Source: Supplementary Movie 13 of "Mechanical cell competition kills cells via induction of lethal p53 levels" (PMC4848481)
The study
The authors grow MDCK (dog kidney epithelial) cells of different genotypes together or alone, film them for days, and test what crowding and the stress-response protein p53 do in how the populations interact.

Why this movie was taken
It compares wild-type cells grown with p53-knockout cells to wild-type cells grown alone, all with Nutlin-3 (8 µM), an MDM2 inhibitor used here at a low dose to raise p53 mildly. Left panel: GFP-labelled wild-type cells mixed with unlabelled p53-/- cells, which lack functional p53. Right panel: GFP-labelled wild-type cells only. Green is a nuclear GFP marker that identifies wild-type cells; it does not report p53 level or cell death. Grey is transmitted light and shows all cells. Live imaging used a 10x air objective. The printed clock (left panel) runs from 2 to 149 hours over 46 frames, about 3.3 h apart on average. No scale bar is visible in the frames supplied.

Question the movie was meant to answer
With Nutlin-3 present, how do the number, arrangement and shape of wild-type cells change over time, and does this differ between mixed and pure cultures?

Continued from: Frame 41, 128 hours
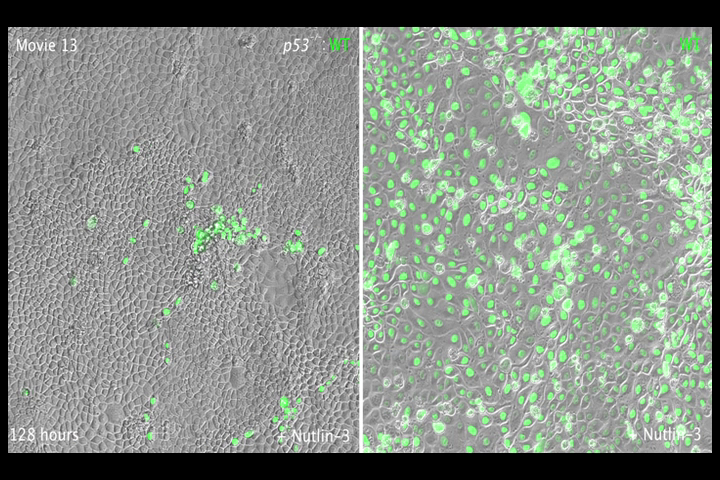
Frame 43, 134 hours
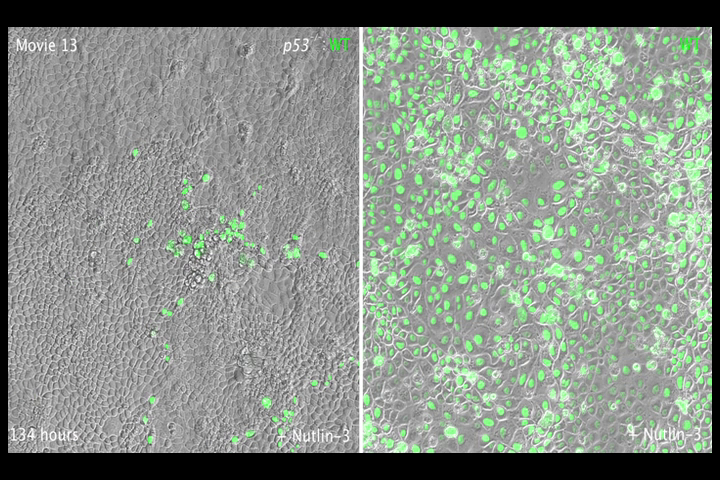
The wild-type refuge is now breaking open from within. At 131 hours, rounded bodies, some carrying GFP and many lacking it, occupy much of the knot's lower side. By 134 the once-continuous core is two GFP-positive groups, with marker-poor rounded bodies between and below them. The group shifted outward has hazy, rounded GFP, so its cells are probably detaching or dying too. Dying or extruded wild-type cells that have lost nuclear GFP are the likeliest source of the marker-poor bodies. The shelter the core seemed to give its cells is therefore temporary. A few outlying singles vanish, one GFP-positive rounded body loses its signal, and the far-margin group loosens. The p53-/- sheet stays confluent; its lower smooth patch shrinks, and beside it an out-of-focus, wrinkled structure with a trace of GFP appears, perhaps a distorted dome or a clump of wild-type cells lifting off.

In the pure culture, clump-rich wild-type tissue keeps advancing into the flat region, reducing it to a small patch beside a large nucleus. Close-packed cells now extend across more of the view, so convergence, perhaps with division, is raising density here despite persistent rounded bodies.

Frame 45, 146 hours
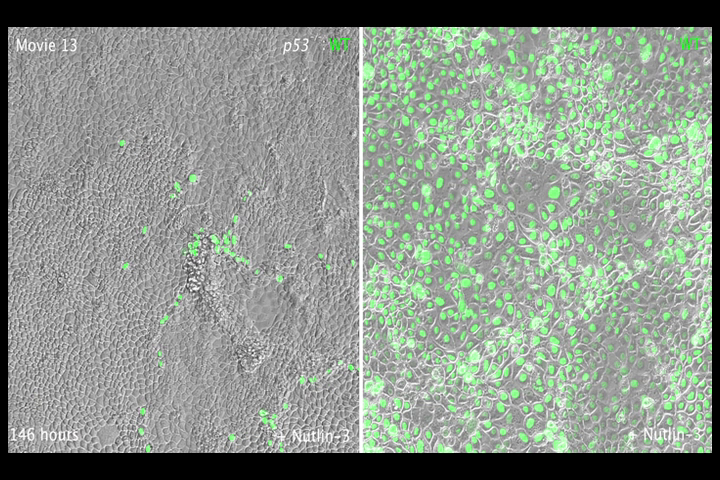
Knockout cells have now taken nearly all the territory in the mixed culture, and the wild-type refuge is down to a few dozen cells. The group shifted outward at 134 hours lies scattered still farther out at 137 and is gone by 146, as expected of loosely attached or extruded cells. The side cluster also shrinks to isolated nuclei. Marker-poor rounded bodies form an elongated mound below the surviving core, probably accumulated dead wild-type cells. A second mound forms farther away: the wrinkled structure of 134 hours is a ring of granular bodies around a diffuse GFP haze at 137 and a heap of marker-poor bodies by 146, so it probably held some wild-type cells too. Survivors taper into single files through confluent p53-/- tissue. The smooth patch beside the knot persists, its cells larger than their neighbours, as expected if a dome stretches them.

In the pure culture, wild-type nuclei become closer and more numerous across much of the view, through inflow, division or both. A flat patch remains beside the large nucleus, so convergence has not erased it. Damage continues here, but the wild-type sheet persists.

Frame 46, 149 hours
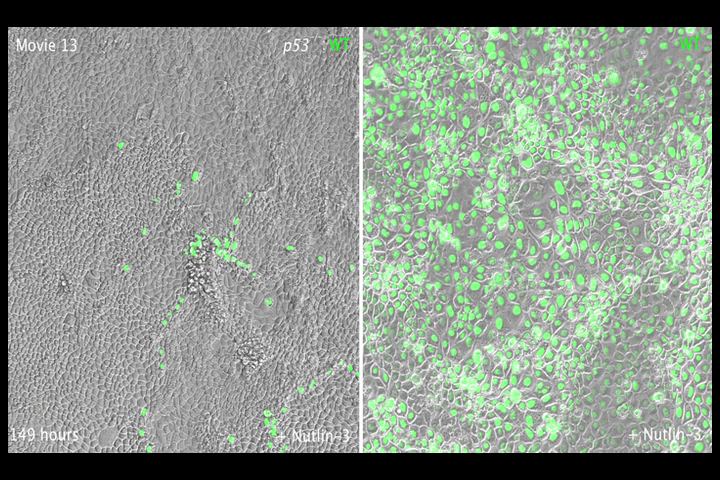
The wild-type cells are nearly eliminated from the mixed culture by the end of filming, but this last interval brings little further loss. Roughly two dozen remain in the refuge, plus single files and isolated nuclei in confluent p53-/- tissue. The smooth patch beside the refuge loses its sharp outline while its large cells come more into focus, and a wild-type nucleus that lay at its edge now lies within it, which fits a dome flattening as trapped fluid escapes. Both mounds of marker-poor bodies remain, so this debris is not cleared quickly.

In the pure culture, the wild-type sheet is still shearing. Close-packed cobblestone replaces spread cells along one side, while the large nucleus barely moves but elongates, and cells beside it line up in parallel. Inflow probably explains much of the added density.

Wild-type cells with Nutlin-3 thus suffer damage in both cultures, yet lose their territory only beside p53-/- cells. Without an untreated culture here, the drug's contribution remains unseparated.

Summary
MDCK cells spread and divide as adherent islands, and Nutlin-3 should raise p53 only in the wild-type cells. Wild-type cells increased in both cultures at first. In the mixed culture, the wild-type strip moved away from a central p53-/- patch until about 50 hours, then was turned back when a second p53-/- group closed in from the other side. By 53-65 hours wild-type colonies were narrow strips of small, close nuclei, while wild-type cells beside free substrate stayed flat. The strips thinned to single file (74-89 hours) and fragmented. Isolated cells disappeared, and a crowded knot persisted until it broke up at about 131-146 hours, leaving roughly two dozen cells beside mounds of marker-poor debris. Confluent p53-/- cobblestone took their place. Proliferation and crawling of knockout cells probably drove this, with compression, death and extrusion removing wild-type cells.

The pure culture formed a flat, shearing sheet by about 65 hours. Rounded, probably dying cells were common and gaps opened briefly, but neighbours kept the sheet largely covered, and it became much denser by 149 hours.

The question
The movie answers clearly for arrangement and shape, partly for number. Beside p53-/- cells, GFP-positive nuclei in view rise from about 40 to 180-195 at 47-62 hours, compact into strips (53-68 hours), thin to chains around a knot (about 100 nuclei at 89 hours), then dwindle to about 40 at 149 hours. Alone, they rise from about 105 to about 340 at 65-89 hours and about 800 at the end, rounded bodies included, as a mostly continuous sheet. Spacing there is widest near 47 hours, about a quarter smaller by 116 and nearly half smaller by 149. Tissue flow prevents exact counts of growth and loss, GFP loss could exaggerate mixed-culture losses, and the pure culture's frames may not be evenly timed. This is one field per condition, with different starting numbers. Without untreated cultures or p53 measurements, the movie cannot show what Nutlin-3 contributes or why wild-type cells die. In the study's companion movie of mouse tracheal cells (Movie 14), labelled wild-type area beside p53-/- cells was steady for 114 hours before Nutlin-3 and fell about 85% over 192 hours with it, against about 15% beside wild-type cells, so in that cell type the loss followed the drug.

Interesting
First, the knot outlasts thinner strips, then collapses (89-146 hours). Interior cells may be sheltered from knockout contact, or simply more numerous at the start; in mechanical competition, losers are thought to die of crowding even away from the border (PMC8137148), which would fit the late collapse from within. Confidence is moderate; seed wild-type patches of defined sizes and track each cell's death against its local density and its distance from the border.

Second, the pure sheet passes from large, flat cells with many rounded bodies to dense cobblestone (116-149 hours). Inflow probably contributes, but drug loss or selection of cells with weaker p53 responses is possible. Confidence is high for the change, low for its cause; film larger fields, replenish Nutlin-3, and measure p21, EdU and the survivors' response to fresh drug.

Third, smooth patches are faintly visible in the knockout sheet from about 101 hours, sharpen by 122 and later blur or shrink. They may be fluid-filled domes, whose cells are stretched (PMC10690596), implying that the winners keep tight junctions and ion transport while displacing neighbours; unusually large, flat cells are the alternative. Confidence is moderate; use confocal z-stacks, ZO-1 staining and ouabain, which should block fluid pumping.

